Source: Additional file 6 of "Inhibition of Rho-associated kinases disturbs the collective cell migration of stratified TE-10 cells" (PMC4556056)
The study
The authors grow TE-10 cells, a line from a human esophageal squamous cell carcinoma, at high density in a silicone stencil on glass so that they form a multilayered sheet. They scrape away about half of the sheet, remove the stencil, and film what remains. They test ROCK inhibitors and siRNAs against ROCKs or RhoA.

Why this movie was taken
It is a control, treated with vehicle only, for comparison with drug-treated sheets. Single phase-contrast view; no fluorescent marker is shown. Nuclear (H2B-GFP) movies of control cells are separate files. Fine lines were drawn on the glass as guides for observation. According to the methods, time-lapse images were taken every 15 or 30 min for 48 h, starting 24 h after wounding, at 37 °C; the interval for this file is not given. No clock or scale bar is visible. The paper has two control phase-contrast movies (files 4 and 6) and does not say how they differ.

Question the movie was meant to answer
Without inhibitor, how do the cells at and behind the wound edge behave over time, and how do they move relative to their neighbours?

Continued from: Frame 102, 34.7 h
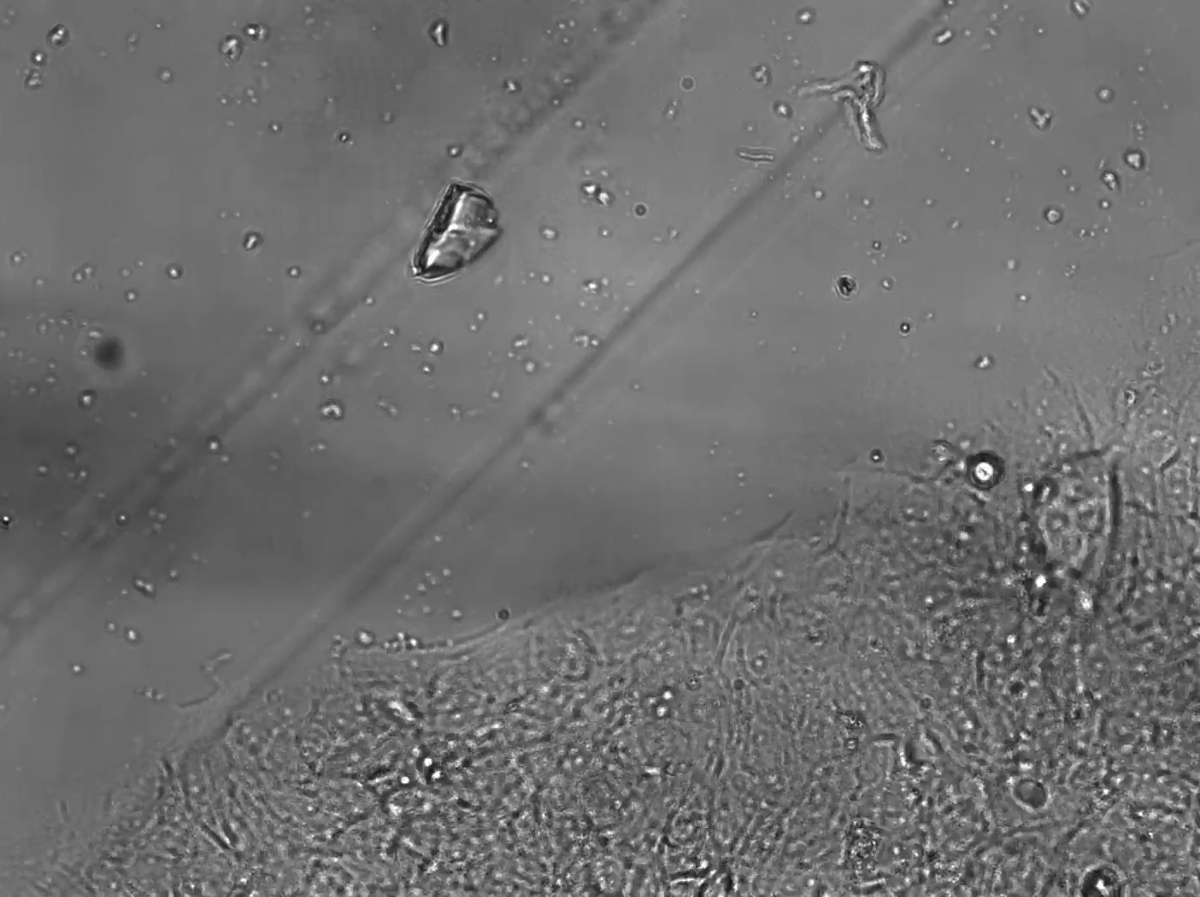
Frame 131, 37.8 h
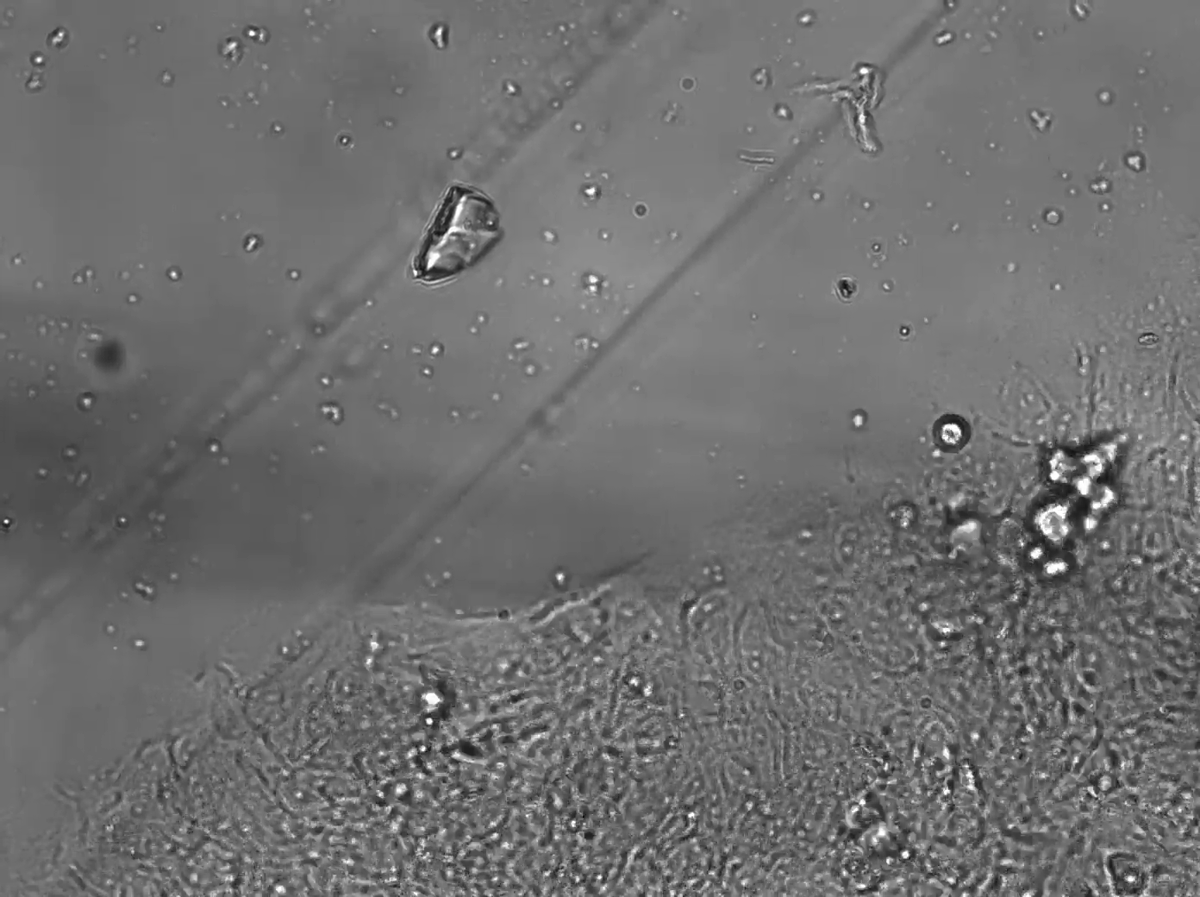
Near the dense end, the swollen cell I left open last time is most likely a giant cell in abnormal, multipolar mitosis, while the sheet around it keeps spreading. By 35.3 h it has rounded into a large, strongly refractile body; from 36.3 h it turns lobed and angular, and by 37.8 h it has broken into several unequal pieces. In the matched H2B-GFP movie (Additional file 7), its broad, lobed nuclear mass becomes brighter and more compact from about 35.3 h, then parts into at least three masses at 37.8 h. Polyploid carcinoma cells with extra spindle poles can divide this way. Apoptotic fragmentation would also give unequal pieces and is not excluded, since chromosome arms are not resolved.

No gap opens around it, so the tissue stays joined. On the opposite flank the leading cells cross the guide line as a broad, thin lamella; the centre gains less at first, its margin rearranging into a short pointed fold. A bright cluster behind this flank moves forward little while the edge advances, suggesting spreading outpaces translocation there, unless the cluster only rests on top. Neighbour exchange is still unresolved.

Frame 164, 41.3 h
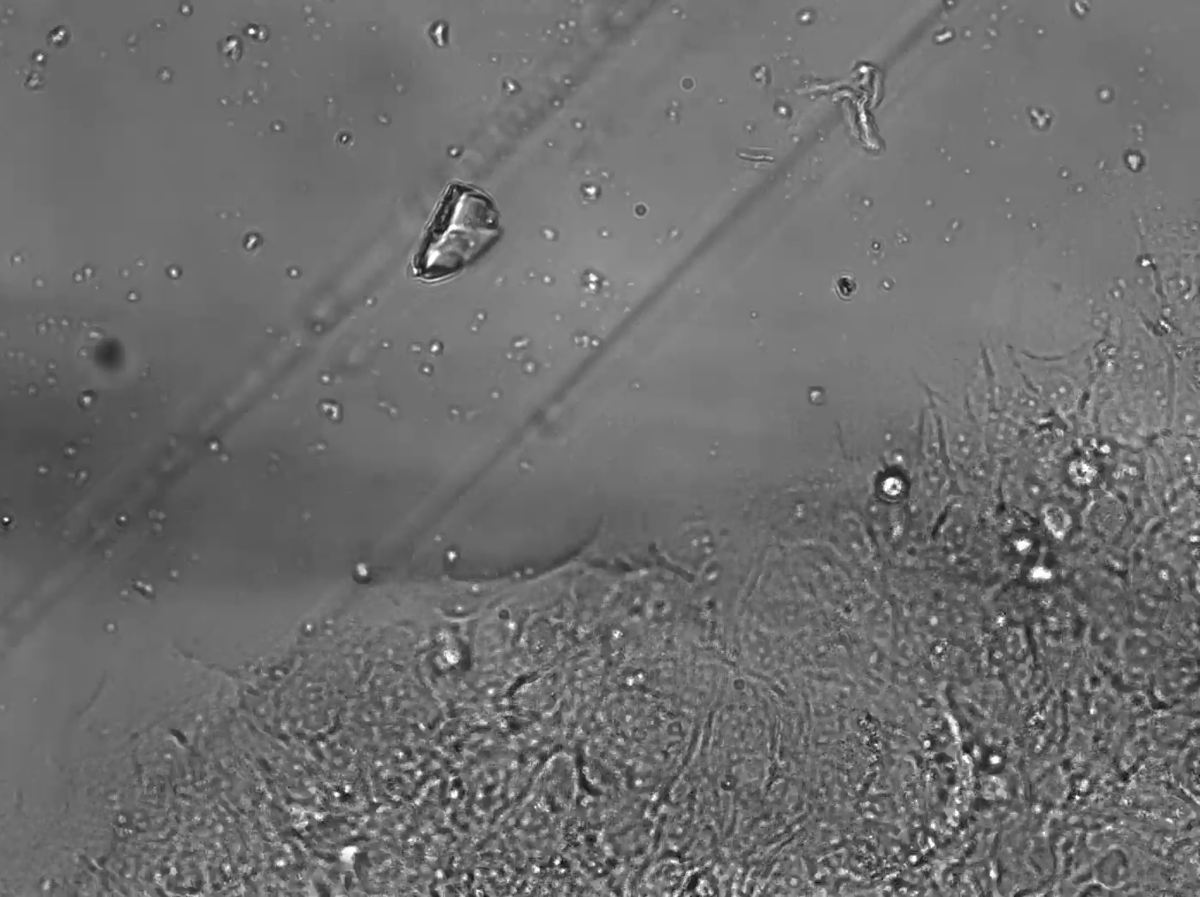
The sheet keeps advancing as one front, fastest at the dense end, where cells push long, tapered lamellar edges past their earlier limit by a little under one nuclear diameter. The centre gains less, its margin curving into a taut arc that ends in a folded point, perhaps under actomyosin tension, and the opposite flank gains least.

Behind the central margin a cell divides: it rounds up by 38.4 h, shows separate bright lobes at 39.0 h and has largely flattened by 39.5 h. The matched H2B-GFP movie (Additional file 7) shows its chromosome plate splitting into two sets between these images. No gap opens around it. A deeper cell rounds at 40.1–40.8 h and is no longer distinct at 41.3 h, outcome unknown.

The pieces of the giant lobed cell lose most of their refractility by 39.0 h, leaving flatter, pale bodies, while its chromatin masses dim toward the interphase level of their neighbours. That fits several daughters respreading after multipolar mitosis better than collapse of dead fragments, whose chromatin usually stays condensed.

Two small bright bodies beside it barely move while the front passes ahead, whereas the flank cluster now shifts forward. If attached, they indicate unequal movement within the sheet.

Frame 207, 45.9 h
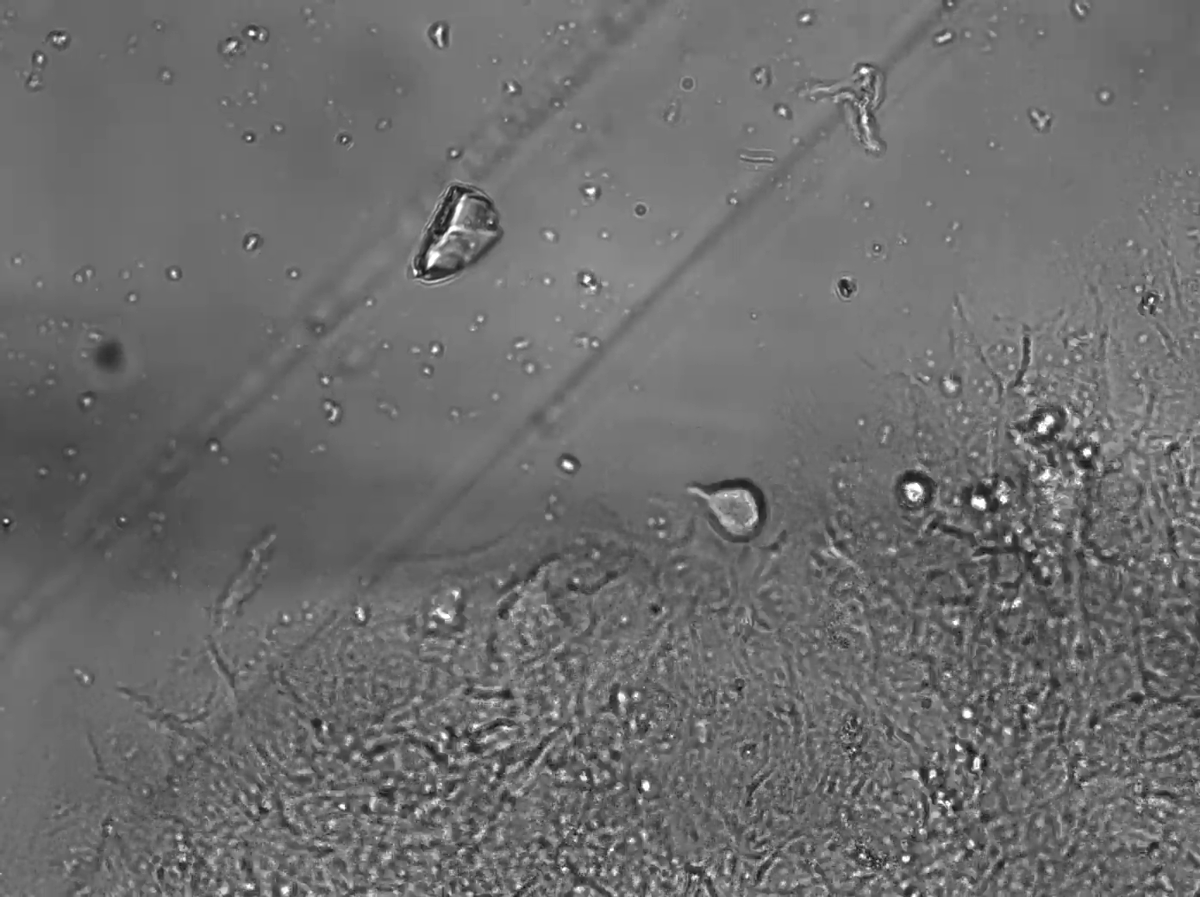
The sheet keeps advancing as one front, with the centre now gaining about as much ground as the dense end, where tapered lamellar edges still reach farthest over the glass. At the centre the taut arc slackens into a fainter, thinner edge, so that tension was probably transient. The elongated body near the opposite flank is not a cell leaving the sheet: it lay on distant glass at 44.4 h, then drifted in.

Deep behind the dense end a cell probably divides: a swollen pale cell there precedes strong rounding at 43.5 h, two similar lobes at 44.4 h and their disappearance by 45.1 h, fitting respreading, though spread daughters are not resolved. Nearer the margin, rounded bodies give way to a granular cluster by 44.4 h, probably dying cells fragmenting. A teardrop-shaped cell or body appears abruptly at the central edge at 45.9 h; it could be a retracting leading cell or a new arrival.

The two small bodies that lagged earlier now shift forward with the front, while a dark granular patch behind them stays put. If that patch belongs to basal cells, upper cells slide past them; if it is residue on glass, it shows nothing.

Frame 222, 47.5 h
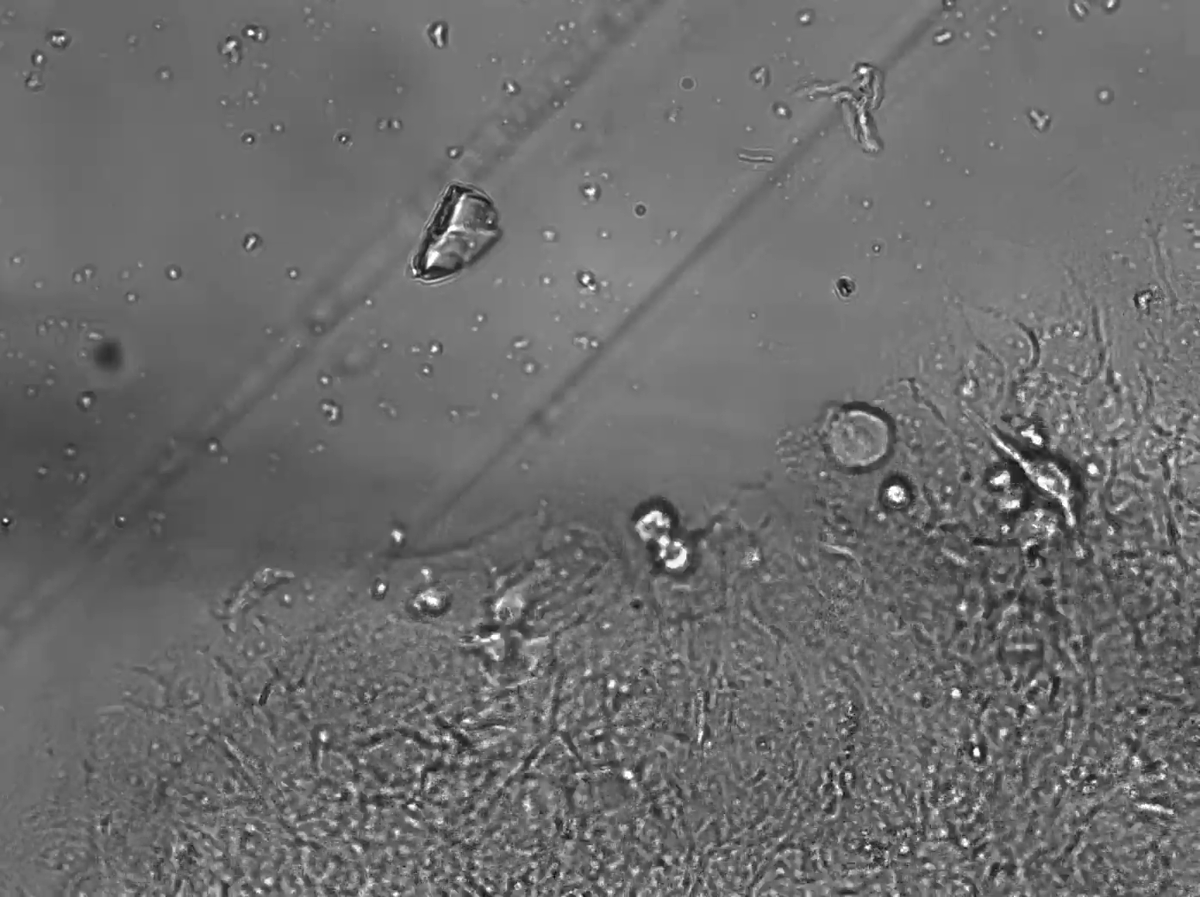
A cell at the central margin probably divides while the sheet stays joined and gains only a little ground. The teardrop-shaped cell draws in its tail and is round by 46.4 h, elongates by 46.9 h and forms two similar bright lobes by 47.5 h. Its tail was thus probably a last attachment left during mitotic rounding, making the new-arrival reading from 45.9 h less likely. RhoA-driven cortical tension and ring constriction would normally power these steps, though only respreading would exclude death.

Nearer the dense end, another cell rounds up between 46.4 and 46.9 h and is still single, with granular traces on its outer side that may be retraction fibres or its lamella; it may be entering mitosis. A bright spindle-shaped cell that emerges nearby, and angular pale bodies behind the central margin, may be contracting or dying cells.

The small bright bodies hardly advance this time, so their earlier shift was not steady sliding. Neighbour exchange remains unresolved.

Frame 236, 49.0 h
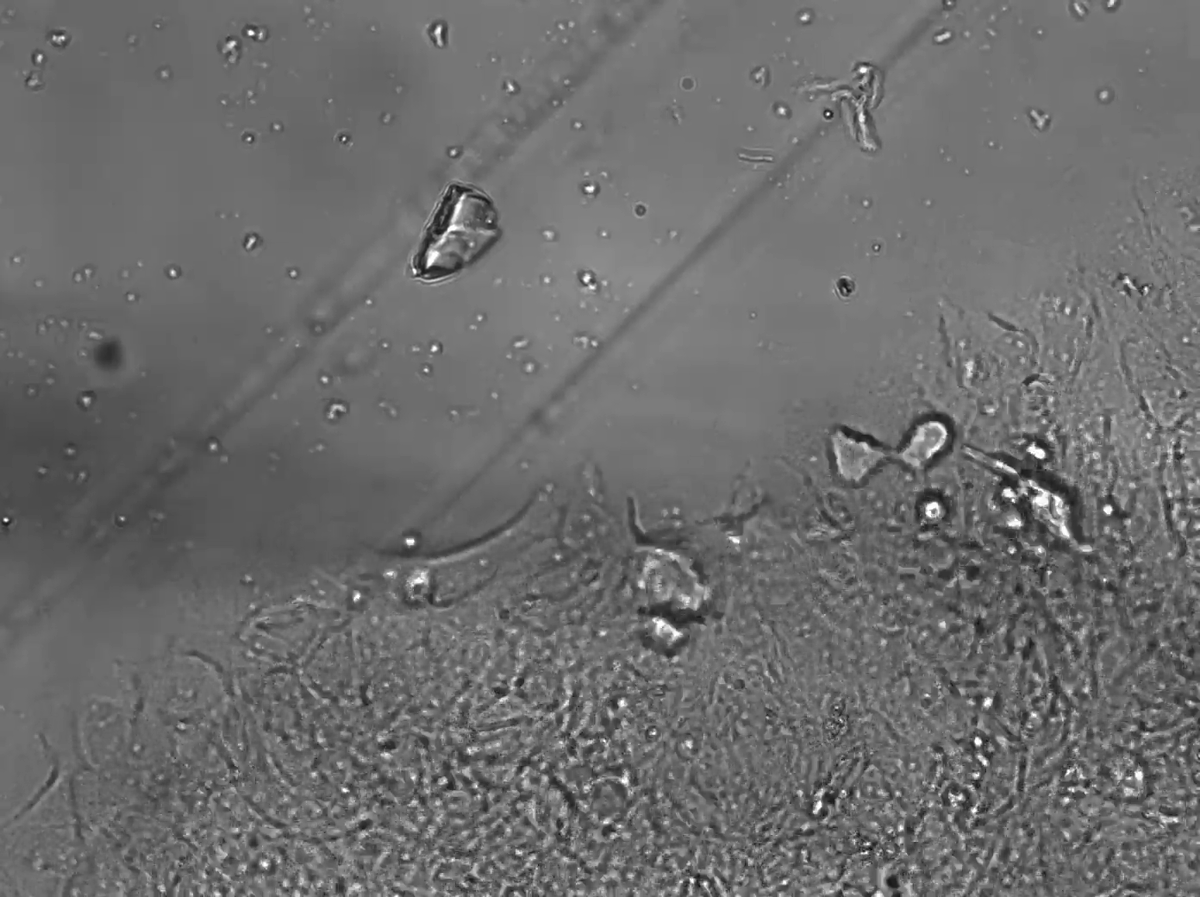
The rounded cell near the dense end divides, the clearest cytokinesis so far, while the sheet stays joined. It is still round at 48.0 h with a faint internal line, probably its metaphase plate, elongates by 48.4 h, and by 49.0 h is two similar lobes joined by a thin bridge. This fits anaphase elongation followed by furrowing, which the RhoA-driven actomyosin ring normally powers. The daughters separate roughly along the local margin, so this division adds a cell at the edge rather than pushing one forward.

At the centre, the daughters formed at 47.5 h start to flatten, and a second cell beside them probably enters mitosis. One lobe pales by 48.0 h, two swollen bodies lie together at 48.4 h, and by 49.0 h a large lumpy body sits beside a small angular one. In the matched H2B-GFP movie (Additional file 7), one of the two bodies holds a new, very bright plate at 48.0–48.4 h while the other carries a dimmer nucleus, so this is not simply one pair dying or respreading unevenly.

The central margin tightens again into a sharp arc, so its tension probably fluctuates, and curved lamellar edges become clearer on the opposite flank. Neighbour exchange remains unresolved.

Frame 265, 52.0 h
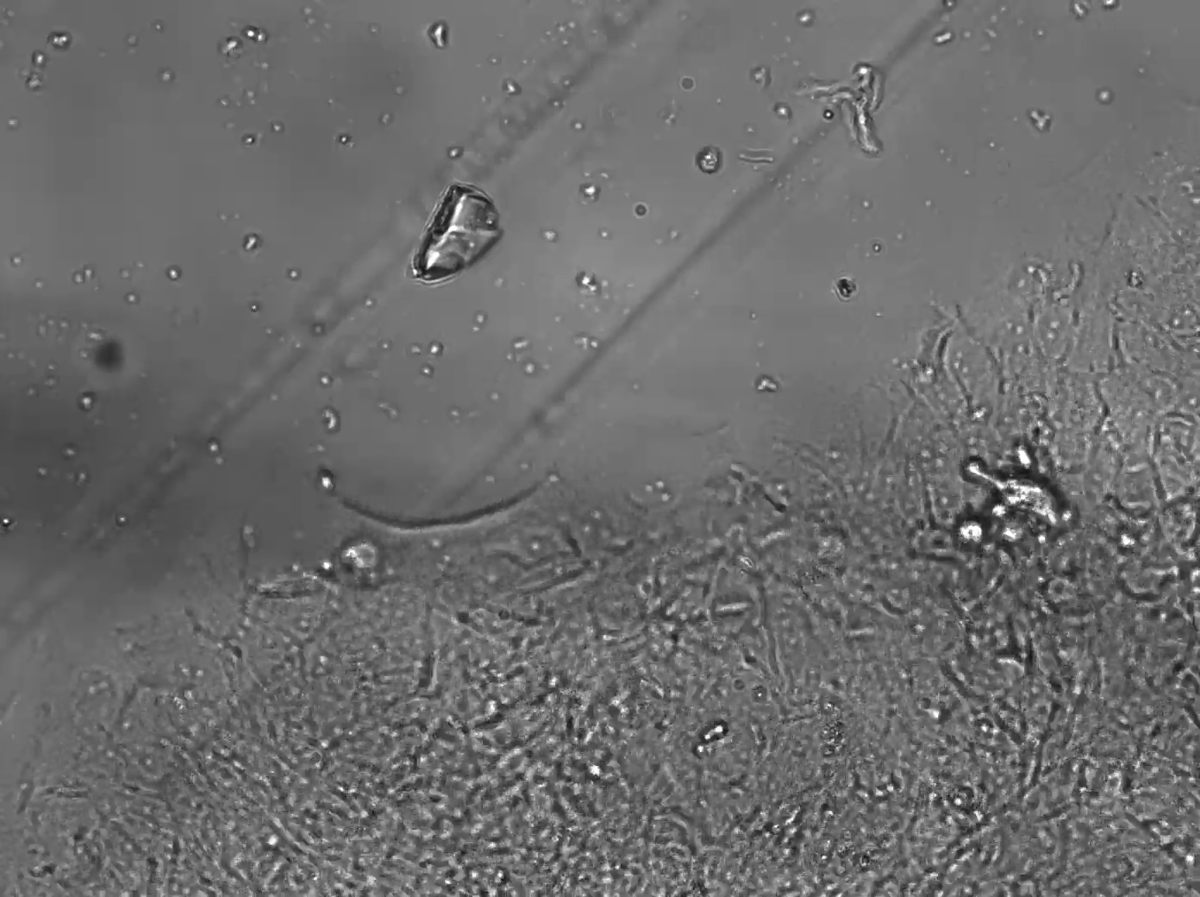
The dividing cells rejoin the sheet by respreading, and the margin around them moves forward. The daughters near the dense end lose their rounded outlines by 49.5 h, leaving thin lamellae there. The large central body flattens into a pale polygon by 49.5 h and fades into the sheet by 50.5 h. Loss of mitotic cortical tension and renewed integrin adhesion would normally drive this. In the matched H2B-GFP movie (Additional file 7), its bright chromatin becomes two masses by 50.0 h, fitting a second central division, although crowded nuclei there leave the daughters uncertain.

Between these sites another cell divides quickly: teardrop-shaped at 49.5 h, two stacked bright lobes at 50.0 h, gone from view by 50.5 h. H2B shows a plate, then two separated sets, then two dimming nuclei at the same spot, so it respreads rather than dies.

The central arc lengthens as its outer end moves onto the glass, suggesting a tensed edge between advancing anchor points. The spindle-shaped cell shortens into a lobed, refractile cluster, probably contracting or dying. The dark granular patch still stays put, but without tracked neighbours it cannot show sliding between layers.

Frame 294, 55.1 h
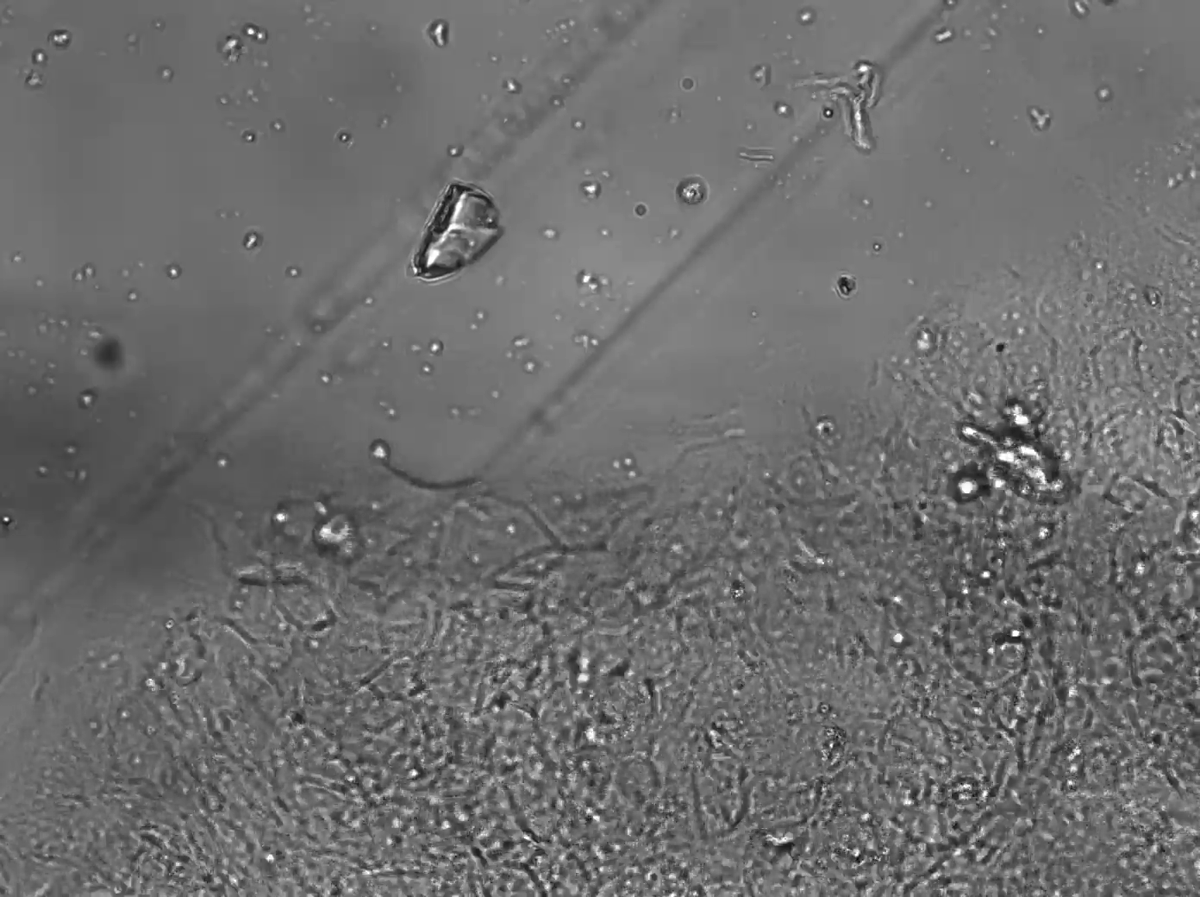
The sheet keeps advancing as one front, and its tensed central arc is closing. Most of this happens by 53.5 h: the arc's outer end moves forward and inward along the margin, and the arc then shortens, leaving only a small hook by 55.1 h. Branching cell outlines now lie where the edge was concave, so leading cells have spread into the bay. Actomyosin contraction along the edge may help, but Rac-driven lamellae filling it from both sides would look similar. Fine lamellar edges also appear farther over the glass beside it.

The lobed, refractile cluster moves forward while keeping its form, so it is probably dying material carried by the sheet. Granular patches behind it barely move. The gap between them widens, as expected if the front outpaces the rear or upper material slides over lower cells; phase contrast cannot separate these.

The deeper two-lobed bright body has lost its refractility by 55.1 h, leaving a granular patch: disintegration or flattening would both fit.

